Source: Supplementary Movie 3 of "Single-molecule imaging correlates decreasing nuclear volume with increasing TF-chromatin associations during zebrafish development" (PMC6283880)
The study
The authors image fluorescently tagged transcription factors, TBP and Sox19b, in live zebrafish embryos by reflected light-sheet microscopy. They examine how these factors interact with chromatin in early development, between the 64-cell and oblong stages.

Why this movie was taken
It is an example of the raw imaging for Sox19b inside a 64-cell stage embryo. Dechorionated wild-type (AB) embryos were injected at the 1-cell stage with mRNA for mEos2-Sox19b, and with eGFP-Lap2β mRNA to mark the nuclear envelope. mEos2 is photoswitched with 405 nm light and excited at 561 nm in a sheet about 3 µm thick; the grey signal is mEos2 fluorescence. Single panel. The drawn white lines mark the outline of the nucleus (closed line) and the surface of the animal cap (line at right). Integration time 50 ms, stated frame rate 10 fps; 50 frames, no printed clock. Scale bar 10 µm.

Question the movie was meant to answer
Can individual mEos2-Sox19b molecules be detected in a nucleus inside the living embryo at this stage, and if so, how do they behave over time?

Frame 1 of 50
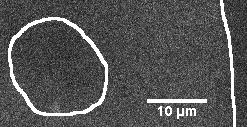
The nucleus belongs to a blastomere of a 64-cell zebrafish embryo, roughly 20 µm beneath the animal cap surface. At this stage, as known from other work, cells cycle about every 15 minutes between DNA replication and mitosis, with very little transcription, and live on maternal RNA and protein. Sox19b is a maternally supplied SoxB1 factor whose HMG domain binds and bends DNA; with Pou5f3 and Nanog it opens chromatin and primes genes for activation. The bulk of that activation comes several cycles later, near the 1000-cell stage, although the miR-430 cluster can switch on as early as the 64-cell stage [PMC6986763]. The experiment asks whether Sox19b already engages chromatin this early. Only a few mEos2-Sox19b copies are photoswitched, so a molecule held on chromatin through a 50 ms exposure should form a compact spot, whereas a freely diffusing one smears into background.

The cell is in an interphase-like state, since the drawn outline encloses an intact nucleus about 16 µm across. Its interior is slightly darker than the cytoplasm, probably because the cytoplasm contributes more autofluorescence, so this contrast need not mean that Sox19b is excluded. No sharp spot stands out. One faint, diffuse patch near the nuclear edge farthest along the scale-bar side could be a moving or out-of-focus molecule, but a single frame cannot establish binding.

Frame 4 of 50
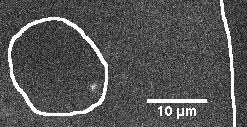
A single Sox19b molecule has probably slowed or settled on chromatin, about 2 µm inside the nuclear edge facing the animal cap. A faint signal appears there in frame 3, then a brighter, more compact spot about 0.5 µm away in frame 4. A freely diffusing transcription factor would typically travel on the order of a micrometre during a 50 ms exposure and smear out, so this concentration of light suggests restrained movement, as expected if the HMG domain is holding DNA. The half-micrometre step is more than chromatin alone should make in 0.1 s, so if both signals are one molecule, it was probably still moving in frame 3 and slowed only in frame 4. It could also have been out of focus at first, or a second molecule could have been switched on nearby. Two frames cannot separate specific binding from a brief nonspecific contact.

The patch seen in frame 1 is gone by frame 2, which fits a molecule that diffused away, left the sheet or bleached, and gives no evidence of lasting binding there.

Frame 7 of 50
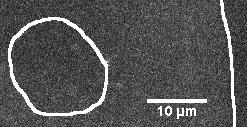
The Sox19b molecule seen in frame 4 has ended its contact, or its mEos2 has gone dark: the spot is absent in frame 5 and does not return at that site through frame 7. The abrupt loss fits a single fluorophore. Its brief appearance, one clear frame after a weak one, suggests a transient encounter with chromatin, such as a nonspecific DNA contact during target search, rather than demonstrated stable binding. Bleaching or blinking would look the same, so this is only a minimum dwell time. A molecule still held on chromatin would be unlikely to drift out of a 3 µm sheet that fast.

No compact nuclear spot replaces it; the faint patches in the scale-bar-side part of the nucleus in frame 6 are weak and would fit mobile molecules. In frame 7 a weak signal touches the nuclear edge facing the animal cap, partly hidden by the drawn line, and another faint one lies about 2 µm outside the envelope in the cytoplasm. The first could be Sox19b near the envelope, but one frame cannot show import or binding.

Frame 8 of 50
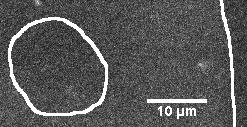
Clear fluorescent signals now appear outside the nucleus, where Sox19b has no chromatin to hold. One is fairly compact and lies about 3 µm beyond the nuclear envelope. The other, about 5 µm beneath the animal cap surface, has a small bright core and a diffuse tail about 2 µm long. Neither was there in frame 7. The tailed one fits a molecule moving during the exposure, perhaps mEos2-Sox19b translated from the injected mRNA and not yet imported. An autofluorescent granule or vesicle drifting through the sheet is also possible. The background of this one exposure is evenly raised, even beyond the embryo, so that rise is stray light or a camera offset and not more Sox19b.

These signals tighten the criterion for binding: because a fairly compact spot can arise without chromatin, the single clear frame at frame 4 is weaker evidence for DNA contact than it first seemed. Persistence at one nuclear site would be more convincing.

Inside the nucleus no molecule is clearly held; a faint, spread patch on the scale-bar side could be mobile Sox19b. The weak signal at the envelope in frame 7 is gone, so it shows neither import nor a lasting association.

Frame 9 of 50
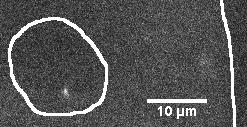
A Sox19b molecule has probably slowed or made contact with chromatin about 3.5 µm inside the nuclear edge on the scale-bar side. It gives the clearest nuclear signal so far, about 0.6 by 1.1 µm at half its height, with a bright end and a weaker tail. That stretched shape suggests movement during part of the 50 ms exposure, perhaps a molecule arriving at or leaving DNA, though two nearby molecules or a slightly defocused one could look similar. The faint patch in frame 8 lay within about 1 µm, so it may have been this molecule still diffusing or just photoswitched. Whether it is bound depends on whether it stays.

In the cytoplasm, the signal near the envelope is gone, while the one beneath the animal cap surface has shifted by about 0.6 µm and lost its bright core. This favours a mobile molecule or particle drifting out of focus over a fixed structure.

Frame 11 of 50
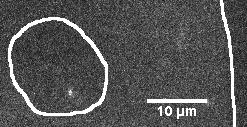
A Sox19b molecule is held at one nuclear site across two consecutive exposures, the strongest sign so far of chromatin contact. Between frames 9 and 10 the bright centre stays within about 0.1 µm while the stretched signal becomes more compact, as expected if a molecule arriving in frame 9 had then settled on DNA.

In frame 11 an equally compact spot of similar brightness lies about 0.8 µm away, toward the animal cap, and nothing remains at the first site. Chromatin in other nuclei usually moves only around a tenth of a micrometre in 0.1 s, so one fixed DNA site is unlikely to have carried the molecule that far. Sox19b probably let go, diffused briefly and was caught again nearby, as in a target search. The unchanged brightness fits one fluorophore throughout, but a second molecule appearing just as the first left or bleached would look the same.

The cytoplasmic signal beneath the animal cap surface has vanished by frame 10, supporting a mobile source.

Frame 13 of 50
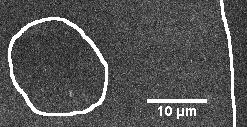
The Sox19b molecule caught in frame 11 may still be on chromatin after a dark moment. Its signal drops into the noise in frame 12, then in frame 13 a weak, slightly elongated signal reappears within about 0.2 µm of the same site. A molecule that had let go would usually diffuse well away in 0.1 s, so the return suggests a held Sox19b whose mEos2 blinked, something this fluorophore is known to do. If so, contact at this site lasted at least about 0.2 s, and one dark frame is not enough to call an unbinding.

The frame 13 signal is faint, though. The molecule could instead have left and been recaptured by nearby DNA, or a second Sox19b could have passed through. Another patch near the middle of the nucleus is weaker still and near noise. Fresh signal at this site in the coming frames would favour a held molecule.

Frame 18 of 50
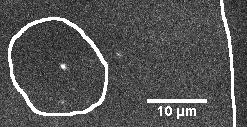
A Sox19b molecule has probably just been caught on chromatin near the centre of the nucleus. Absent in frame 17, it gives in frame 18 the brightest nuclear signal so far, a compact spot under 1 µm wide. That much light in one place fits an in-focus molecule restrained for most of the exposure, though two overlapping molecules are possible. How long it stays will show whether this is more than a brief contact. A much weaker patch about 2 µm inside the scale-bar-side nuclear edge could be mobile or defocused Sox19b.

At the frame 13 site a weak signal shows once more, in frame 15, within about 0.3 µm and after a dark frame 14; it is gone from frame 16. If frames 11 to 15 are one blinking mEos2, whose dark gaps in other preparations average about 0.1 s [PMC3520911], Sox19b was restrained there for roughly 0.4 s. Repeated recapture nearby would look the same, so this hold is only tentative.

In the cytoplasm, a signal about 2 µm outside the envelope appears in frame 17, then shifts roughly 0.5 µm and fades. Slow movement therefore also occurs without chromatin, perhaps in a granule or on a membrane, so two-frame visibility alone cannot prove DNA binding.

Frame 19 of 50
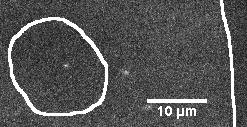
A Sox19b molecule probably remains restrained near the centre of the nucleus for a second exposure, though perhaps not on the same stretch of DNA. Its spot is smaller in frame 19, with only about a quarter of the light, and lies about 0.5 µm closer to the animal cap. That is less than free diffusion would usually cover in 0.1 s, but more than expected of chromatin alone, so a brief release and recapture nearby is plausible. Alternatively, frame 18 held two overlapping molecules and one left or bleached, which would explain both the dimming and the shifted centre. Partial bleaching within the exposure or a slight loss of focus could also dim the signal. The weak patch near the scale-bar-side nuclear edge is gone, as expected for a mobile or bleached molecule.

In the cytoplasm, the earlier signal disappears and two others appear: a diffuse one about 3 µm outside the envelope, and one farther from the nucleus, about 7.5 µm outside it. Either could be the earlier particle after moving quickly or a different one; two frames cannot link them.

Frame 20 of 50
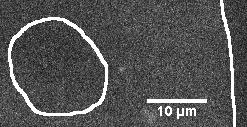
The Sox19b molecule near the nuclear centre has ended its contact, or its mEos2 has gone dark: the spot restrained through frames 18 and 19 is absent in frame 20, and nothing above noise replaces it nearby. If one molecule made both spots, it was slowed for roughly 0.1 to 0.2 s, in keeping with the short encounters seen so far. Bleaching would shorten this apparent time, and a blink could still be followed by a return.

In the cytoplasm, the signal just beyond the envelope dims and shifts about 0.9 µm toward the nucleus, while the one farther from the nucleus gives way to a broader patch about 1.7 µm away. Both changes fit mobile sources, perhaps Sox19b awaiting import or small granules leaving focus. One step toward the nucleus does not show directed transport.

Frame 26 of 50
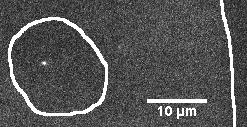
A Sox19b molecule has probably been caught on chromatin about 5.5 µm inside the nuclear edge facing away from the animal cap. Absent in frame 24, it gives a weak compact spot in frame 25 and a much brighter one within about 0.1 µm in frame 26. That small shift fits the slow jiggle of chromatin itself, so this is cleaner evidence for one held site than the 0.4 µm step between frames 18 and 19. The rise in light fits a molecule that arrived or was photoswitched partway through frame 25, or that came into better focus; a second molecule could also contribute. Two exposures still cannot tell specific from nonspecific binding.

Before this, no Sox19b was clearly held: a faint, stretched patch near the nuclear centre lasts only through frame 21, as expected for a mobile or defocused molecule. Signals in the cytoplasm, including a compact one about 2 µm outside the envelope in frame 21, do not persist at one site.

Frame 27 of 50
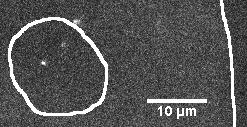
The Sox19b molecule on the side of the nucleus away from the animal cap is still held, now for a third consecutive exposure. Its compact spot has shifted by only about 0.1 to 0.15 µm since frame 26 and keeps a similar brightness. From frame 25 onward it has therefore been restrained for at least about 0.2 s, the longest unbroken hold so far. Such steady position fits a molecule gripping DNA and moving with the chromatin; a freely diffusing one would have gone micrometres away. Whether the site is a specific motif remains open.

A second nuclear signal, faint and spread out, appears about 4.5 µm from the held molecule, probably a mobile or defocused Sox19b. The contrast between the two supports restraint as the cause of the sharp spot.

Just outside the envelope, an elongated signal about 1.5 µm long appears for the first time. It could be Sox19b nearing import or a granule; one frame cannot show which.

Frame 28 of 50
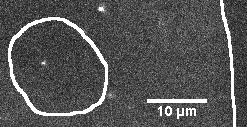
The Sox19b molecule on the side of the nucleus away from the animal cap stays held through a fourth consecutive exposure, so its restraint since frame 25 now spans at least about 0.3 s. Its spot moves by less than 0.1 µm from frame 27 and dims somewhat, but remains compact. The dimming could be a slight loss of focus, or bleaching or release partway through the exposure. The steady position points to one chromatin-bound molecule more than to repeated release and recapture, though a longer hold still does not identify a specific motif.

The fainter nuclear signal is gone within one frame, as expected for mobile Sox19b, although bleaching would look the same.

The signal touching the envelope also disappears, giving no evidence of import. A bright, compact one appears in the cytoplasm nearly 5 µm from the nucleus, and a faint one about 1 µm outside the envelope. The bright one again shows that persistence, rather than sharpness in one frame, is what separates the held nuclear molecule.

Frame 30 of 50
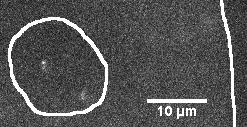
The Sox19b molecule on the side of the nucleus away from the animal cap is still held, now through a sixth consecutive exposure, so its restraint since frame 25 spans at least about 0.5 s. In frame 29 the spot stays compact, within about 0.1 µm and at least as bright as in frame 28, so the earlier dimming was not the start of release or bleaching. In frame 30 the bright end remains at the site, about a quarter dimmer, and extra weak light lies beside it, centred about 0.9 µm away. Because the main spot itself has not moved, a second Sox19b close by is a likely source; the held molecule beginning to let go during this exposure would look similar.

A fainter nuclear patch, about 2 µm inside the envelope toward the scale-bar side, is weak in frame 29 and shifts by roughly 0.9 µm as it brightens and stretches, probably a mobile Sox19b.

The bright cytoplasmic signal vanishes within one frame, unlike the held molecule.

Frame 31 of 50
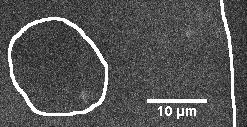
The Sox19b molecule on the side of the nucleus away from the animal cap has ended its contact, or its mEos2 has gone dark: the spot present from frames 25 to 30 drops into noise in one step, with nothing compact nearby. Complete loss between exposures fits a single fluorophore. The extra light beside it in frame 30 leaves release possible, since a freed molecule would diffuse and smear out, but bleaching cannot be excluded and a blink could still reverse. The roughly 0.5 s hold is therefore a minimum, and still the longest so far.

The fainter nuclear patch toward the scale-bar side persists within about 0.2 µm. Its peak is lower but its total light is nearly unchanged, so it has spread rather than bleached. That weakens the reading of it as simply mobile: it may be a Sox19b loosely restrained or slightly out of focus.

In the cytoplasm, a weak, diffuse signal about 6 µm beneath the animal cap surface could be unimported Sox19b or a granule.

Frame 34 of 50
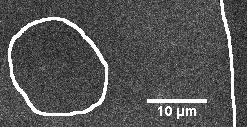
Sox19b probably still marks chromatin near the place of the long hold, though very dimly. The bright molecule of frames 25 to 30 does not return at its own site through frame 34, so a short mEos2 blink is less likely, and that contact, or the fluorophore, probably ended at about 0.5 s. But a faint signal appears about 0.9 µm away, where the extra light lay in frame 30. In each of frames 32 to 34 it is close to noise, yet it recurs in almost the same place, and averaged over the three it stands out more than anything else in the nucleus. A freely diffusing molecule would not do that. It may be a second Sox19b held there, or the first one released and caught again; its low light suggests poor focus or an mEos2 that is on for only part of each exposure.

The fainter molecule toward the scale-bar side is lost by frame 32, so its restraint lasted at most a few exposures.

The otherwise empty nucleus does not mean that Sox19b has left: only a few copies are photoswitched, and unswitched or fast-moving ones would be invisible here. In the cytoplasm, the signal beneath the animal cap surface vanishes by frame 32, as expected for a mobile or bleached source.

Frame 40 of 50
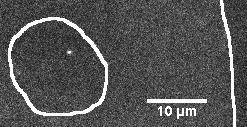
A Sox19b molecule has just come into view about 3.5 µm inside the envelope, on the animal-cap side, and was probably restrained while it was lit. Nothing marks this site through frame 39; in frame 40 it gives a bright, compact spot, among the sharpest so far. It may have arrived from outside the sheet or just been photoswitched. If mEos2 was on for only part of the exposure, even a moving molecule could look this sharp, so whether it is on chromatin depends on whether it stays.

Before this, the nucleus is almost dark, but the faint signal near the former long hold persists: it returns in frame 36 and is barely visible in frames 37 and 38, all within about 0.4 µm of where it lay in frames 32 to 34, after a dark frame 35. A blinking or repeatedly recaptured Sox19b restrained there is now the better reading, over roughly 0.6 s from frame 32. It then fades into noise. A small, weak spot about 3.6 µm from the frame 40 molecule appears only in frame 36; it is narrower than a held molecule's image, so it may be noise.

The weak patch just inside the far nuclear edge in frame 40 may be another brief Sox19b contact. Faint cytoplasmic patches stay near noise.

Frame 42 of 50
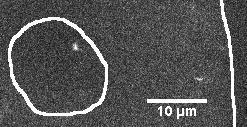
The Sox19b molecule that came into view in frame 40 remains visible through frames 41 and 42, but it is not held at one place. It shifts by about 0.6 µm and then 0.7 µm, both times toward the envelope on the animal-cap side, ending about 2 µm inside it. This is much more than the roughly 0.1 µm steps of the molecule held in frames 25 to 30. Two steps correspond to about 1 µm²/s, close to the 1.4 to 1.6 µm²/s of diffusing Sox2 in mouse stem-cell nuclei and far above its bound form [PMC4381973], so the molecule may simply be diffusing, slowed now and then by brief DNA contacts.

The spot broadens and its total light more than doubles from frame 40 to frame 41. Frame 40 may therefore have caught only part of an exposure, which would also explain its sharpness. A second molecule, a slow complex or a fluorescent particle could look similar, and two steps the same way do not show directed transport.

The patch near the far nuclear edge is gone by frame 41. In frame 42 a streak about 1.4 µm long appears in the cytoplasm, probably unimported Sox19b or a granule in motion.

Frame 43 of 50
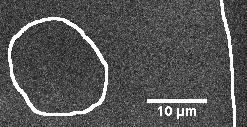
The Sox19b molecule that was shifting toward the envelope on the animal-cap side has escaped detection. Its spot, still bright in frame 42, falls into noise in frame 43, and nothing compact appears elsewhere in the nucleus or at the envelope. It was therefore followed across three exposures, about 0.2 s, while moving more than chromatin should, in contrast to the roughly 0.5 s hold at one site in frames 25 to 30. Loss in one step fits a single mEos2 that bleached or blinked, or a molecule that diffused out of the sheet. In frames 41 and 42 it gave about twice the light of the molecule held earlier, so two copies moving together cannot be excluded, though the sudden loss speaks against a particle carrying many fluorophores, which would more likely dim gradually. Its earlier steps toward the envelope did not lead to any visible exit.

The cytoplasmic streak vanishes in the same interval, as expected for a mobile or bleached source, so no Sox19b is visibly restrained now.

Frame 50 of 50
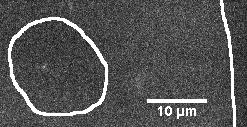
A Sox19b molecule is probably held, or repeatedly recaptured, on chromatin about 5 µm inside the nuclear edge facing away from the animal cap. Weak in frame 46, it forms a small compact spot in frames 47 and 48, drops to near noise in frame 49, and returns in frame 50. The three clear positions lie within about 0.3 µm, so an mEos2 blink during one hold of at least about 0.3 s is plausible. Release and quick rebinding, or a second molecule, would look similar. The place is within about 0.3 µm of the faint signal of frames 32 to 38, so this chromatin region may be catching Sox19b repeatedly, or one molecule there may have gone dark and recovered.

Nearer the far nuclear edge, a different weak spot in frame 45, nearly 3 µm away, shifts by about 0.8 µm in frame 46 and is then gone. It fits a molecule that was slowed but not held.

In the cytoplasm, a signal about 4.5 µm outside the envelope appears in frame 46, sharpens in frame 47 about 0.4 µm away, and vanishes; another, just over 1 µm outside, lasts one exposure. Both fit mobile sources.

Single mEos2-Sox19b molecules are therefore probably detectable at this stage. Most contacts look brief, with an occasional hold of about half a second, but bleaching and binding specificity remain unresolved.

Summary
Sox19b, a maternal DNA-binding factor, is seen a few molecules at a time in an interphase-like nucleus of a 64-cell embryo. Only a few mEos2-tagged copies are photoswitched: a restrained molecule forms a compact spot, while fast ones blur into background. Over about 5 s (times from the stated 10 fps) the nucleus is mostly dark, broken by short appearances. Early contacts are brief or shift: one clear exposure at about 0.3 s (frame 4), a pair in frames 9 and 10 with an equally bright spot 0.8 µm away in frame 11 (0.8–1.0 s) that may flicker on until frame 15, and a pair at 1.7–1.8 s (frames 18–19). The longest unbroken hold lasts about 0.5 s (2.4–2.9 s, frames 25–30), with steps near 0.1 µm, then ends in one step. A much dimmer signal about 0.9 µm from it recurs in frames 32–38. From 3.9 to 4.1 s (frames 40–42) a molecule moves at about 1 µm²/s, much faster than chromatin. At 4.5–4.9 s (frames 46–50) a signal shows again within 0.3 µm of the dim site, with a dark exposure in frame 49. Cytoplasmic signals come and go, and no import is seen.

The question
Partly. Individual mEos2-Sox19b molecules are very probably detectable: compact nuclear spots appear and vanish between exposures, as single fluorophores do, most clearly in frames 25–31. There one molecule stays nearly still for about 0.5 s and is then lost. Most others are visible for one to three exposures, and some shift by 0.5–0.8 µm (frames 10–11, 18–19, 40–42). The behaviour is therefore mixed: brief encounters, apparent hopping or slow diffusion, and an occasional hold consistent with chromatin binding. Compact cytoplasmic signals (frames 8, 28) mean that sharpness alone does not prove DNA contact, but persistence is more telling: a clear spot reappears within 0.25 µm in the next exposure in 7 of 23 nuclear cases and 1 of 19 cytoplasmic ones, although most of the 7 come from the single long hold. In mouse stem cells, nonspecific Sox2 contacts last about 0.7 s and specific ones about 12 s [PMC4381973], so a 0.5 s minimum cannot establish specific binding. The movie does not show whether losses are release, bleaching or blinking.

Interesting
1. A dim signal recurs at one place in frames 32–38 and again, brighter, in frames 46–50, within 0.3 µm, and lies 0.7–0.9 µm from the long hold of frames 25–30. That chromatin region could catch Sox19b repeatedly, or one mEos2 there could have been dark for about 0.8 s and recovered; mEos2 dark gaps average about 0.1 s but can exceed 0.5 s [PMC3520911]. Confidence is moderate for the recurrence, low for the cause. Mapping many events against a chromatin label, and against randomised positions, would test it.

2. The molecule in frames 40–42 steps 0.6 and 0.7 µm while remaining visible, and its light more than doubles before it disappears. It could be diffusing freely at a rate near that of Sox2, hopping along chromatin, or travelling in a complex. Confidence is moderate for the motion, low for the mechanism. Faster stroboscopic imaging, with a DNA-binding-dead HMG mutant, would separate these.

3. Compact or slowly shifting cytoplasmic signals (frames 8–9, 17–18, 28, 46–47) could be Sox19b awaiting import or held on a structure, or autofluorescent granules. Confidence in identity is low. Uninjected embryos, omitting 405 nm light, and mEos2 alone would distinguish these.

